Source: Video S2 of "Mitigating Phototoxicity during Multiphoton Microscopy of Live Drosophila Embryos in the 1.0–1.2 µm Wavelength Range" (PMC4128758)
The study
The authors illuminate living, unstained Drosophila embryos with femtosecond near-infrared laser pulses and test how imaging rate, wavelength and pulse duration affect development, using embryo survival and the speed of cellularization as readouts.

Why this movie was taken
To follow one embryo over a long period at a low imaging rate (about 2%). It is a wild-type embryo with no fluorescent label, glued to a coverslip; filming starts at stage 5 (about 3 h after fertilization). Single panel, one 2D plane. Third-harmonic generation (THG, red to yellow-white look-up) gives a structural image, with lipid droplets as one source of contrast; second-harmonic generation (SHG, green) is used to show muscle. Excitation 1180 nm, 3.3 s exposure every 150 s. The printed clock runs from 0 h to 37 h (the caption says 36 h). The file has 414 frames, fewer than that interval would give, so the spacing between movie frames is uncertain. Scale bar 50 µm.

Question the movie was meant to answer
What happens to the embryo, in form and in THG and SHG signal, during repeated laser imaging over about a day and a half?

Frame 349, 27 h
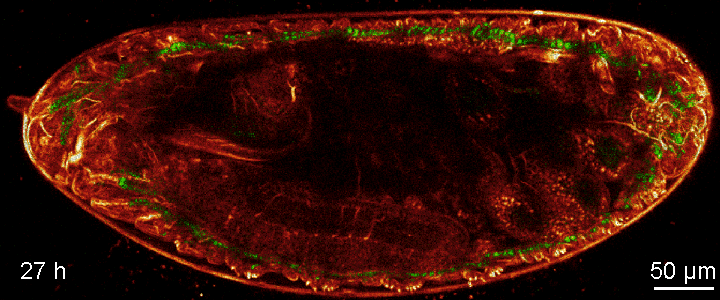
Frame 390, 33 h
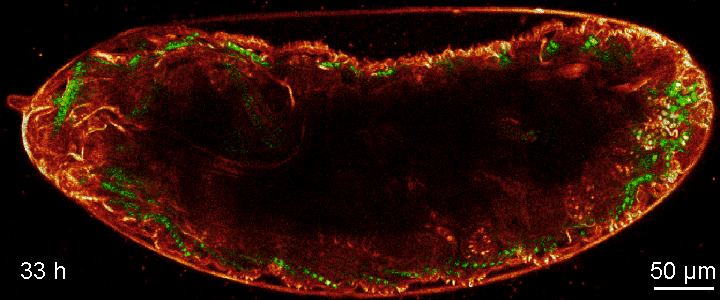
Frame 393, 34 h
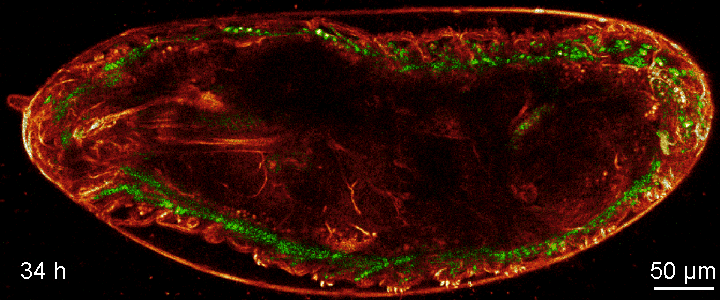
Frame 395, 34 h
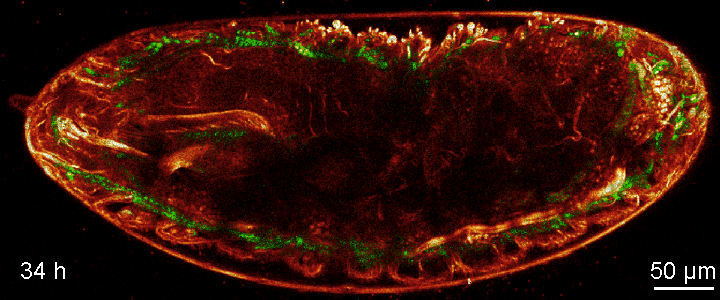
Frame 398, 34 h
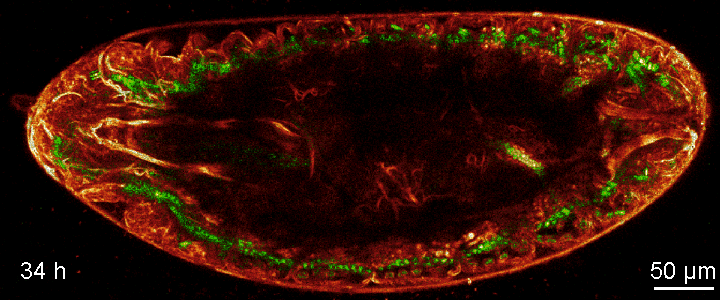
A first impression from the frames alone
About 12 h between probable tracheal gas filling and hatching. Frames: dorsal paired tubes brighten strongly just after 24 h, and the animal leaves its envelope just after 36 h while still moving actively in between. Established knowledge: at 25 °C gas filling is normally followed by hatching within a few hours. Inference: a uniform slowdown by cool temperature would stretch all stages alike, yet earlier stages looked late by a smaller proportion. The delay may therefore sit in hatching itself: motor coordination, tearing the envelope, or a cost of light exposure concentrated in gas-filled, cuticle-rich tissue. Survival alone would miss such an effect.

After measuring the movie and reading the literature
Long wait between air-filled breathing tubes and hatching
In the one fly embryo filmed to hatching, the breathing tubes filled with gas on a normal schedule but the animal left its egg envelope about 12 hours later on the movie's clock, longer than the usual few hours; the cause, including any effect of the laser, is untested.

The test that would decide the cause, timing unilluminated siblings in the same mount, cannot be run. This is 1 embryo of 1, and only its timing is seen.

The timing is real on the printed clock. Between frames 329 and 330 the dorsal tracheal trunk changes from a dark lumen with thin walls to a brilliantly bright tube, and branches follow, as a liquid-to-gas change should look (inference). The animal leaves between frames 406 and 407, 11.9-12.2 h later.

The clock is the obvious trap: time per frame doubles near frame 50 and near frame 325, just before filling. Top-edge drift of the envelope and growth of muscle second-harmonic signal roughly double per frame there but keep the same rate per clock hour (-0.39 and -0.41 px/h; 0.81 and 0.81 log units/h). Not everything agrees: drift is faster (-0.54 px/h) just after the change, the left edge changes only 1.4-fold, the right edge shows no break there, free breaks fall at 310-317, and texture correlation shows no lasting step at frame 50. I leave about 0.12 for a shorter true interval.

Development up to filling was not slow. It took about 23.8 h from the end of cellularization, which published data place near 22 C (interpolation). The usual wait to hatching would then be about 3-4 h (established knowledge, scaled). So the stretch lies after filling, as the first reader suspected.

Within the interval, SHG area rose from about 14% of its later level and levelled near 31-32 h. Poses often repeated until about 28 h, then never did. At about 34.1 h the envelope shortened by 8 um with the same spots in focus, possibly a leak; exit came two hours later. SHG could also rise because tissue clears.

A light effect is untested. The imaging rate is far below that which lowers survival, but cellularization ran ~35% above the paper's unilluminated speed, which is either a warmer stage or the paper's own sign of perturbation. The simpler reading is the mount: dechorionated, glued, in PBS. Kuntz and Eisen set hatching aside as highly variable after dechorionation and saw larvae with filled tracheae fail to escape, mostly in mild hypoxia. Oxygen here is unknown.

The paper reports 36 h and claims no delay, while giving roughly 24 h to a larva at 20 C; Fig 4 does not show filling. What remains new is one timed interval.

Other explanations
1. Light-specific delay (first reader). FOR: illumination continues throughout; cellularization ran ~35% above the paper's unilluminated speed, and faster cellularization is the paper's own sign of light perturbation, though a warmer 22 C fits equally and also fits the time to filling. AGAINST: about 2% imaging rate, while Fig 3A shows no survival loss up to about 16%. No sibling control. ~0.12.
2. Clock artefact, true interval 3-6 h. FOR: spacing change sits 5 frames before filling; texture correlation shows no lasting step at the first change; drift is not perfectly continuous and two other edges do not show a clean doubling. AGAINST: top-edge drift and SHG rates; published minimum time to filling rules out uniform spacing; the authors state 36 h and over a thousand exposures. ~0.12.
3. Slow maturation after filling, or filling early relative to muscle. FOR: SHG area rises about seven-fold after filling; non-repeating movement only from ~28 h. AGAINST: time to filling is normal; SHG may rise because tissue clears; no reference curve. ~0.12.
4. Uniform cold. At 19 C the interval would stretch to ~4-5 h, not 12 (scaled from established knowledge). ~0.02.
5. Tubes not gas-filled. Sudden filling of a visible lumen argues against. ~0.02.
Other causes ~0.05.

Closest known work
Nearest: PMC3998915 (opened): uniform scaling to tracheal filling, hatching excluded as highly variable after dechorionation. Same: normal filling time, unreliable hatching. Differs: no filling-to-hatching values in the passages read; oil on gas-permeable film.
PMC4670008 (opened): larvae with filled tracheae struggle and fail to escape, mostly in mild hypoxia; at 21% oxygen 12-30% failed to hatch. Differs: failure, not a timed delay.
PMC6073635 (opened): hatching more variable than all other landmarks; interval values lie in figures I could not see.
PMC3631234 (opened): first nerve-driven bursts ~4 h and first full wave ~3 h before hatching; here non-repeating movement lasts ~8 h.
PMC4736026 (opened): filling coincides with contractions made in order to hatch.
Left as new: one embryo with a timed ~12 h interval and its order of events (SHG rise, envelope shortening, exit).

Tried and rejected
Uniform frame spacing: rejected mainly by the published minimum time to filling, with drift and SHG in support. Texture-correlation step at the first clock change: not found beyond a brief dip; counts mildly against the clock. Displacement script failed on an argument error and was not repeated, so no motion test of the first change exists. Bottom-edge measure was unusable. Frame averaging at clock changes: noise did not fall. Refocusing as cause of the envelope shortening at 394: surface spots stay sharp; the whole-frame jump at 191-192 is a probable refocus or stage move. Duplicate frames: none.

